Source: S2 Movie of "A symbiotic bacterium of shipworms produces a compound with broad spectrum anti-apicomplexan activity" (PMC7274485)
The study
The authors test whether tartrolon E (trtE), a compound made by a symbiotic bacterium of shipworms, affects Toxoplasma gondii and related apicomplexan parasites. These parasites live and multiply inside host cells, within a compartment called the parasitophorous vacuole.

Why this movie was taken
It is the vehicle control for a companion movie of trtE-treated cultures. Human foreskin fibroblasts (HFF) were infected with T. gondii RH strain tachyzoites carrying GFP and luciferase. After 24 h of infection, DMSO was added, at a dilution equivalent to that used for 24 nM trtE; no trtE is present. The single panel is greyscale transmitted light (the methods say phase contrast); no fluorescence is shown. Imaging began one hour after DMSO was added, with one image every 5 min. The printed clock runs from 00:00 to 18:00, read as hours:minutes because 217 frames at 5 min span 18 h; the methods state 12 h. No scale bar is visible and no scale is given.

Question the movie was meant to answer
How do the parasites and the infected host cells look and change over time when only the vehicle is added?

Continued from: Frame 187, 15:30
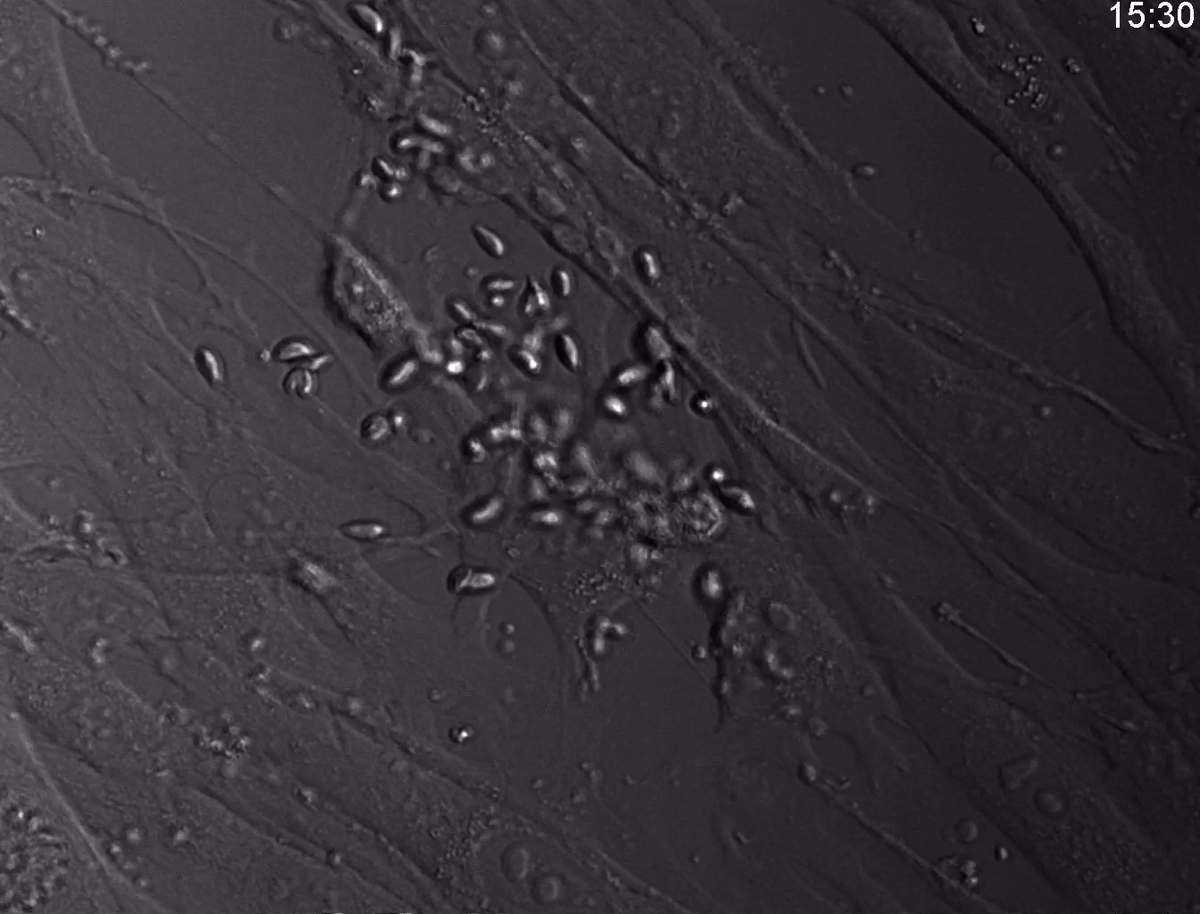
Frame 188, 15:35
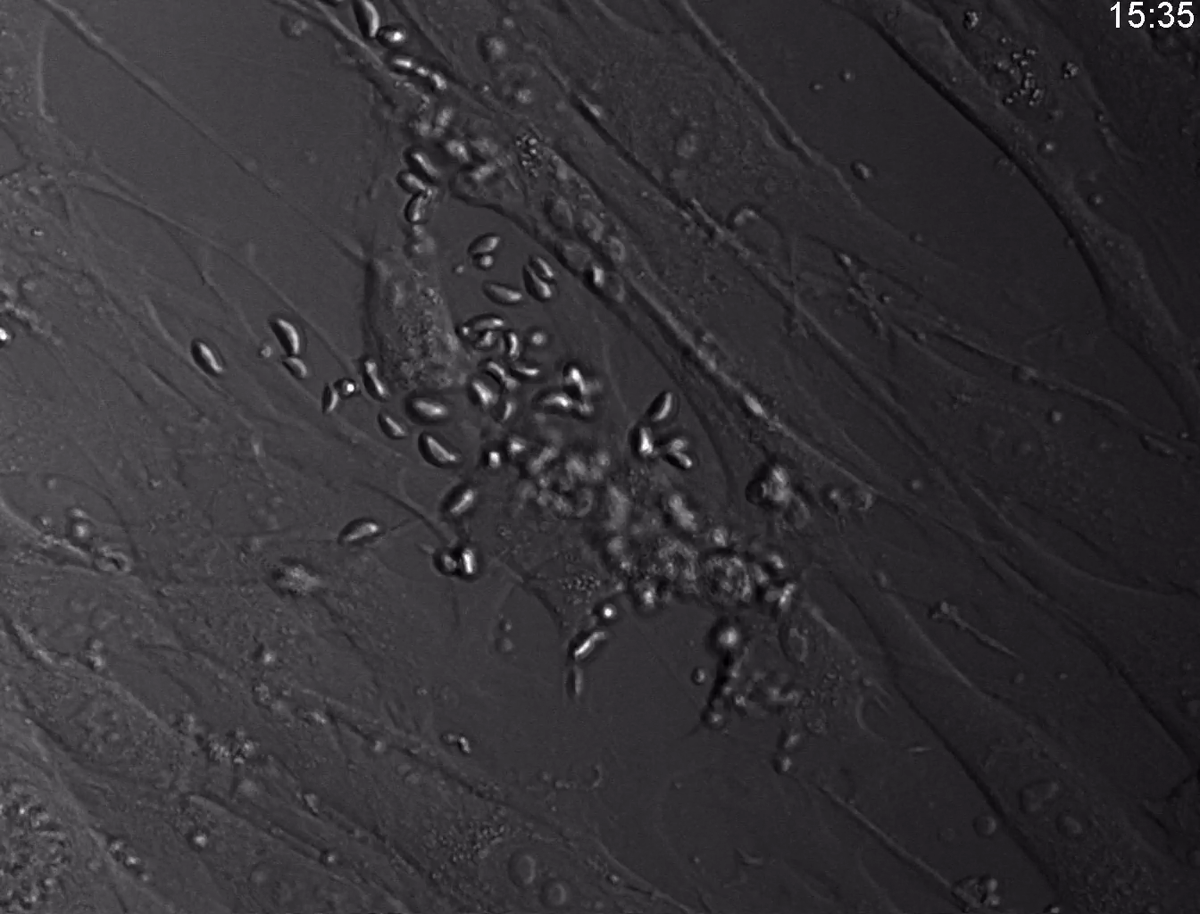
The contracted fibroblast beside the egress site is already relaxing, so its collapse was reversible and not lysis. The thick spindle of 15:30 is now a broader, flatter, granular body with softer edges, although its old sheet has not fully returned. Falling actomyosin tension with renewed adhesion would explain this. Tachyzoites crowd its lower end and line up along its upper tether, so parasite contact remains a possible trigger, but I see no clear parasite inside it.

Along the upper fibroblast, about four or five muted ovals now lie within the margin, up from three, with a bright parasite pressed beside one of them. Further invasion is likely, though overlap and focus make the count uncertain.

Free tachyzoites have again changed position and heading in several directions, while two on the opposite flank barely move, so motility remains uneven. The residue slides farther along the fibroblast with parasites still clustered around it, so some of their displacement is probably passive.

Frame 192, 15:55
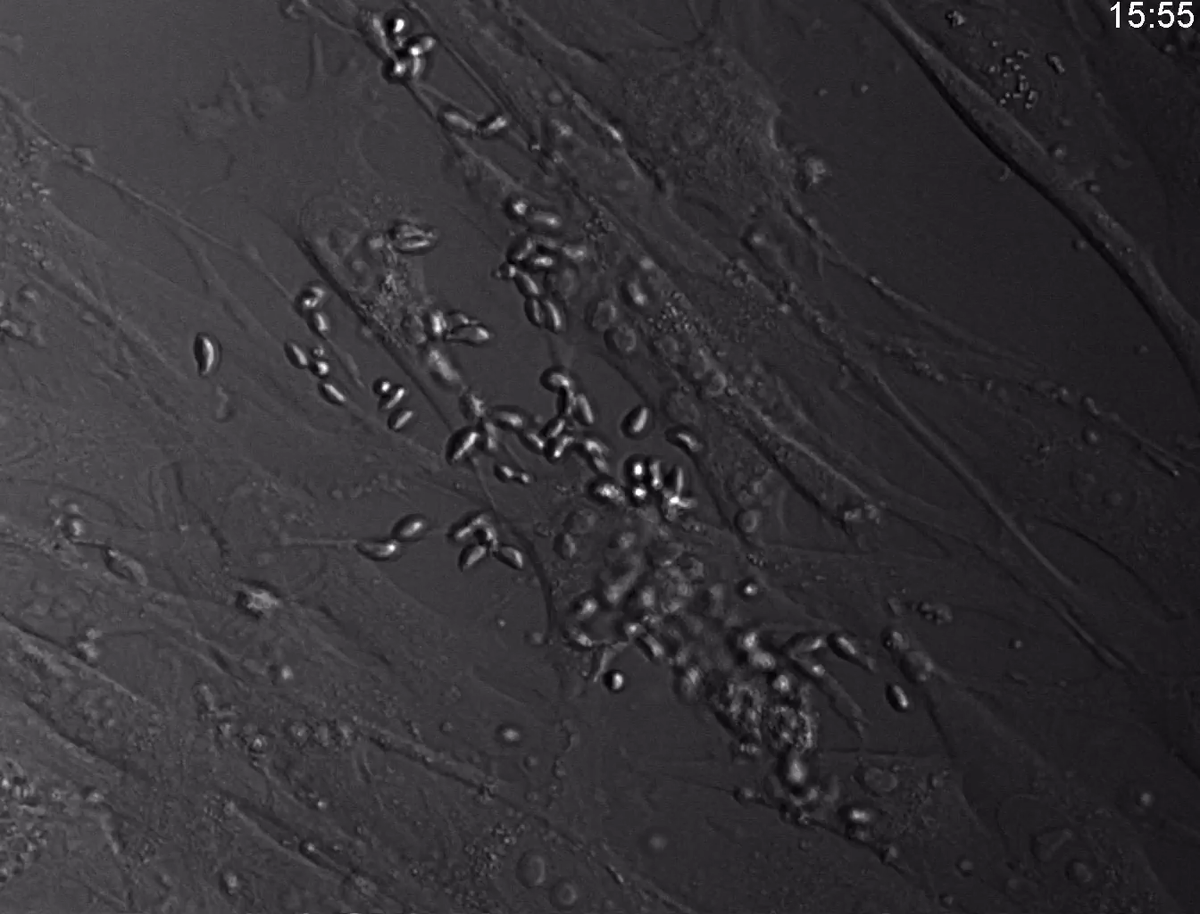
The invasion wave is continuing, and the earliest entrants are probably settling into new vacuoles. Along the upper fibroblast, the muted bodies become plumper and rounder from 15:40. By 15:55 several sit well inside the margin, some with a fine outline, as expected of single tachyzoites in young parasitophorous vacuoles, though the vacuole membrane itself is not resolved. Pale ovals also now show in the thin cytoplasm between the residue and the free pack. These suggest entry into another cell, or parasites below focus.

Many tachyzoites remain outside, still bright and changing place at each interval. Now that they are spread out, I count about 80 bright ones at 15:50, plus several muted ones. That exceeds the 64 of six doublings, so one founder needs a seventh, unless more than one vacuole was involved. They increasingly form pairs, V-shapes and short chains, some lined up along thin host strands. Surface adhesins may hold them to each other and to these fibres, but sister pairs still joined basally are possible.

The contracted fibroblast flattens into a slimmer, granular body with parasites pressed on it, so it survives. Beyond it, a neighbour pushes a ruffled sheet into bare space from about 15:50. The residue keeps sliding away with attached parasites, and I see no second host lysis.

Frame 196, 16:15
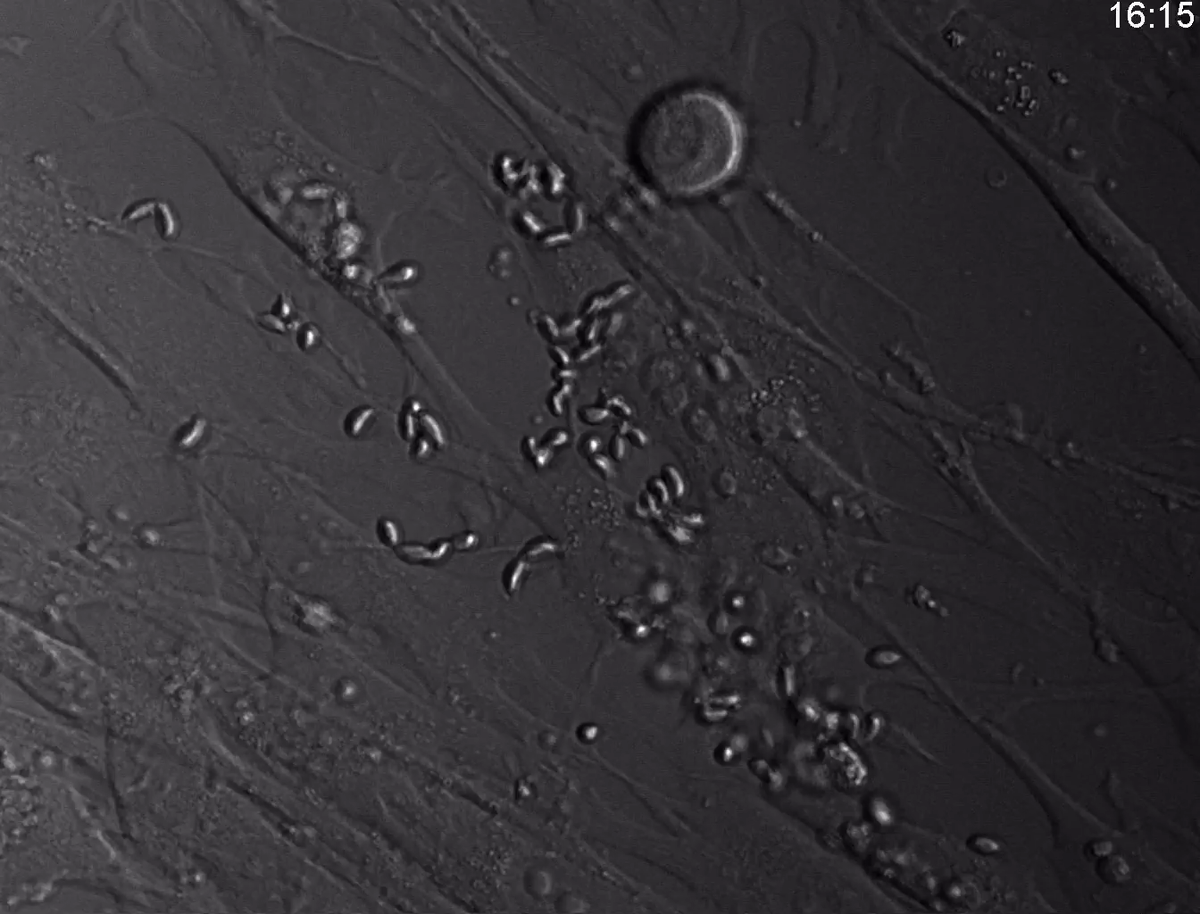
A fibroblast above the egress site is probably entering mitosis. Its broad, granular sheet thickens at 16:00, pulls in by 16:05 and is a smooth ball by 16:10, with thin, retraction-fibre-like strands still anchored below it. Rising cortical tension and loss of adhesion would do this, as in the earlier divisions. Without chromosomes or a furrow, contraction or swelling before death is also possible, and I see no clear parasites inside.

Many tachyzoites remain extracellular an hour after egress. They keep changing partners and headings but increasingly form chains, especially along the upper fibroblast's margin, so they may be adhering to host edges or to each other more than dispersing. Muted ovals persist deeper in that cell, shifting together with its granules, which supports an intracellular position; they do not clearly increase, so invasion may be slowing.

The previously contracted fibroblast crawls away from the egress site with parasites on or in it, trailing a long tail. The residue loosens as it keeps sliding away.

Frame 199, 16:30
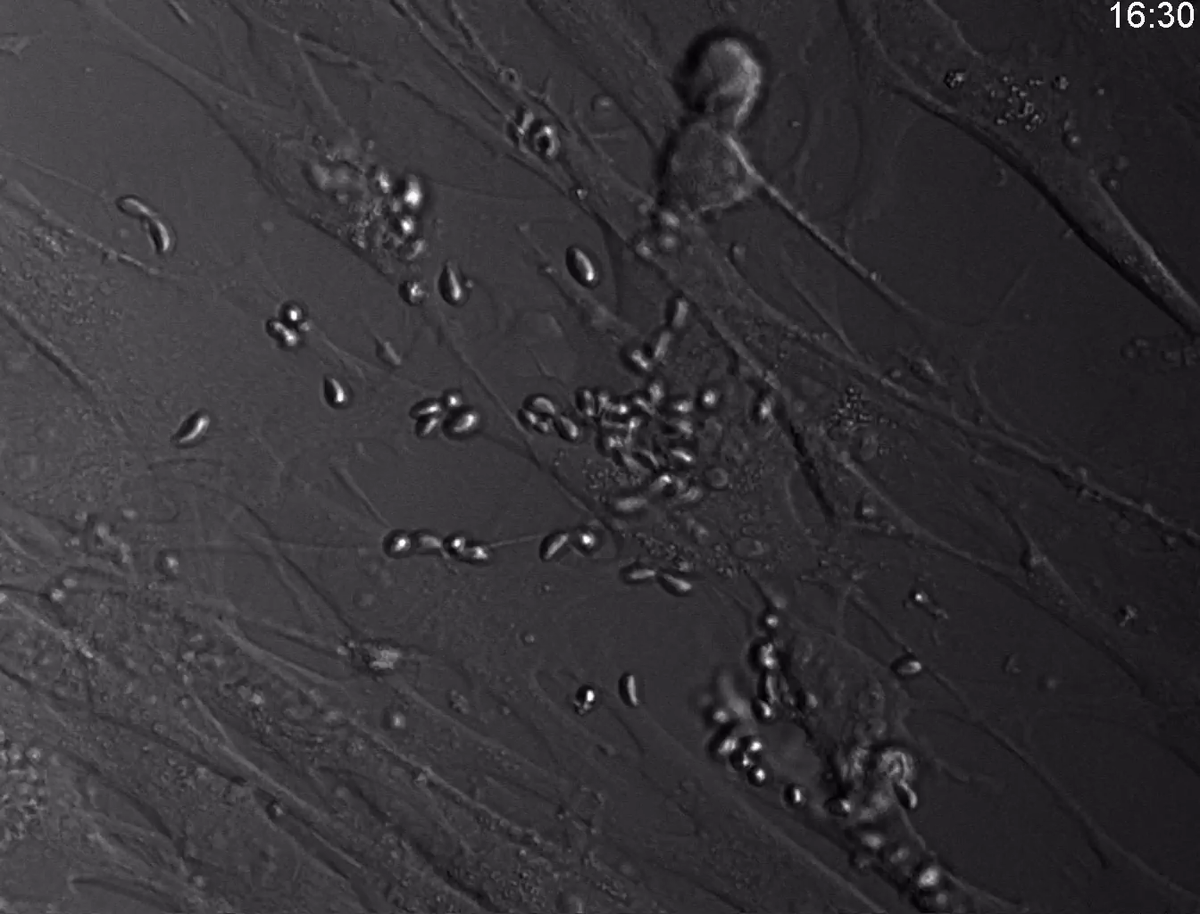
The fibroblast above the egress site has divided, which supports the mitotic reading at 16:15 over swelling before death. It tightens into a smaller ball at 16:20, is two rounded bodies by 16:25, and by 16:30 the lower one is flattening against its tether while its sister stays round. Host cells beside a lysed one are therefore still dividing in DMSO.

The extracellular tachyzoites are gathering, not dispersing. Chains along the upper fibroblast's margin converge by 16:25 into a radiating pack, then a dense patch over its granular cytoplasm. A dark new edge or fold appears beside them, so the host is probably retracting and dragging attached parasites together, with gliding adding to it. This is not a new rosette: the parasites stay bright and irregularly oriented. They now obscure the muted ovals, so invasion cannot be judged here.

Elsewhere, some still change partners and headings, while one on the opposite flank hardly moves away.

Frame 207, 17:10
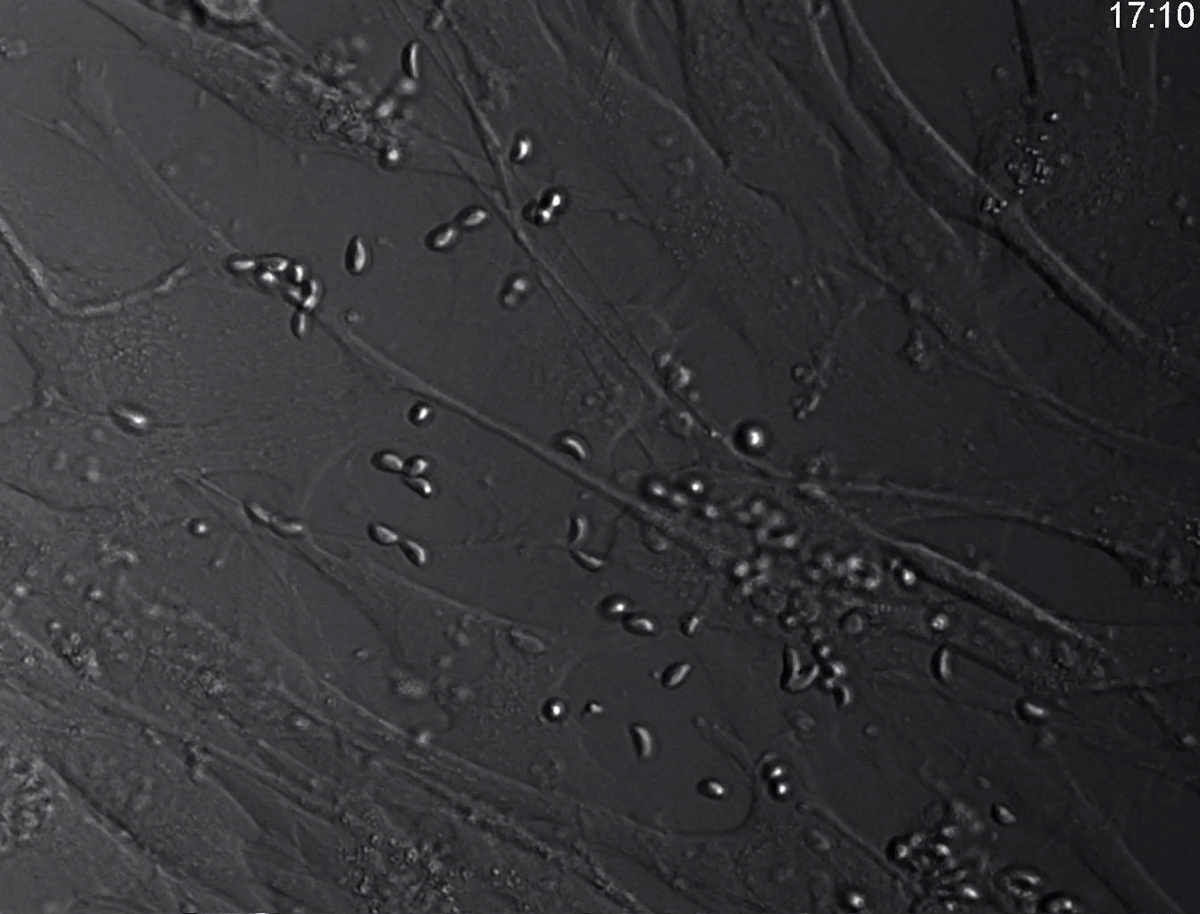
The fibroblast carrying the parasite pack is retracting and migrating, dragging many tachyzoites with it. By 16:45 its margin has drawn into a long, taut, rope-like tail, and the pack slides toward the far end of the cell through 17:10. This supports host traction as a cause of the gathering at 16:30.

From 16:50 many bodies in the pack look softer and rounder, and by 17:10 they are spread through the cell's granular region. Some have probably been internalised, but lying beneath the cell or out of focus would look similar. Others remain bright outside: chains across the gap break into pairs and singles that keep changing heading, while several gather along the rear of the tail. Extracellular parasites are therefore still motile about two hours after egress. One plump oval becomes a large sphere by 17:05, perhaps a failing tachyzoite or one seen end-on.

Both daughters of the fibroblast that divided have flattened by about 16:50, completing re-adhesion. I see no second host lysis.

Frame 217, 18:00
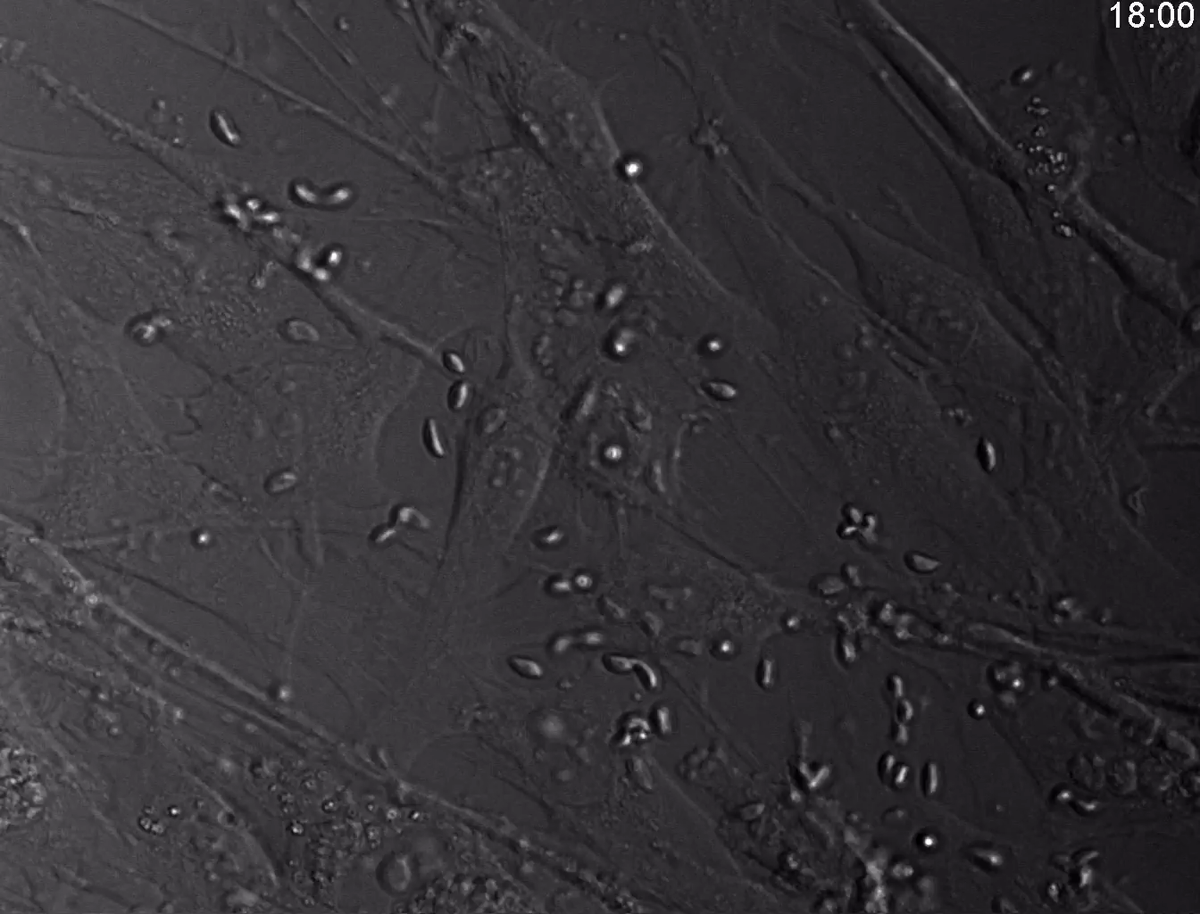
Nearly three hours after egress, the tachyzoites are mixed: some are probably settling inside new hosts, while several dozen remain outside and motile. The retracting fibroblast carries its granular pack farther from the egress site through 17:35. Its rope-like tail fades by 17:50, as if its adhesions were releasing, and bright parasites left behind keep changing partners and headings.

From about 17:25–17:30, fibroblasts spread into the vacated space, one beneath the tail with its nucleus visible. Single muted ovals lie within these thin sheets from the start, and by 18:00 there are several in the cytoplasm of one beside the old egress site. This suggests new infections, although parasites pinned beneath the cell would look similar, and no rosette has formed; there has hardly been time for one division.

The sphere I thought might be a failing tachyzoite became knobbly at 17:20 and four-lobed by 17:25, so it was probably several parasites clustered tightly, though fragmentation is possible.

No second host lysis is visible. In DMSO, this brood grew and egressed, its progeny probably reinvaded, and neighbouring fibroblasts kept migrating and dividing.

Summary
*Toxoplasma* tachyzoites multiply inside a vacuole in a host fibroblast, leave by rupturing it, and must enter new cells to continue. At 00:00 one brood formed a rosette with about ten petals visible. It divided nearly synchronously at 00:45–01:00, and probably again around 06:15 and 11:00, giving several petal groups by 08:55 and a dense mass by 12:40–15:05, although host shape and focus altered the crowding. The vacuole held throughout, even when neighbours rounded and divided against it (04:15 and 06:00).

Between 15:05 and 15:10, about 40 h after infection, the host lysed, leaving its cytoplasmic remnant and what are probably two bared nuclei. From 15:15 the parasites scattered in several directions, favouring gliding and active egress; about 80 were countable by 15:50. Muted ovals in a neighbouring fibroblast from 15:10 suggest rapid reinvasion. After 16:15 many parasites gathered in chains and packs, partly dragged by a retracting host, and several dozen were still outside at 18:00. Fibroblasts meanwhile kept migrating, sometimes contracting reversibly, and dividing (00:45, 01:35, 03:15, 04:15, 06:00, 09:25 and 16:25).

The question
With vehicle alone, the brood grew, egressed and spread, while fibroblasts beyond its host survived and kept moving and dividing. The movie answers this partly. Growth before egress is clear from 00:00 against 15:10, with one doubling plain at 01:00 and two later ones likely. Egress and host lysis are clear at 15:10, and dispersal at 15:15–15:35. Reinvasion is probable, with the best evidence at 15:10–15:55 and 18:00, but no entry was captured and no new rosette formed. Only one egress was followed in one field, without fluorescence, so rates cannot be judged. The contrast with trtE needs the companion movie.

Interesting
1. Many tachyzoites were still outside nearly three hours after egress despite nearby fibroblasts, often in chains or clusters. Mutual adhesion, damage or few accessible entry sites could delay invasion. I am fairly sure they persisted, but not why. Staining surface SAG1 before and after permeabilisation would count outside and inside parasites; a viability dye would test damage.

2. Neighbours divided at least seven times, but the brood's host never did, and it seems to have had two nuclei from 05:30 until lysis. Infection might have made an earlier cytokinesis fail, as reported in endothelial cells (PMC6715697), or the fibroblast was binucleate beforehand. I am fairly confident of the two nuclei, less that one cell held both. Labelled histone and membrane in the host, filmed from invasion, would settle it.

3. The host narrowed from about 13:45 and vesicles gathered by 14:30, before egress. Host failure might trigger exit, or parasite load might cause both. One example makes this tentative. Imaging parasite calcium and host membrane integrity together across many vacuoles would give the order.

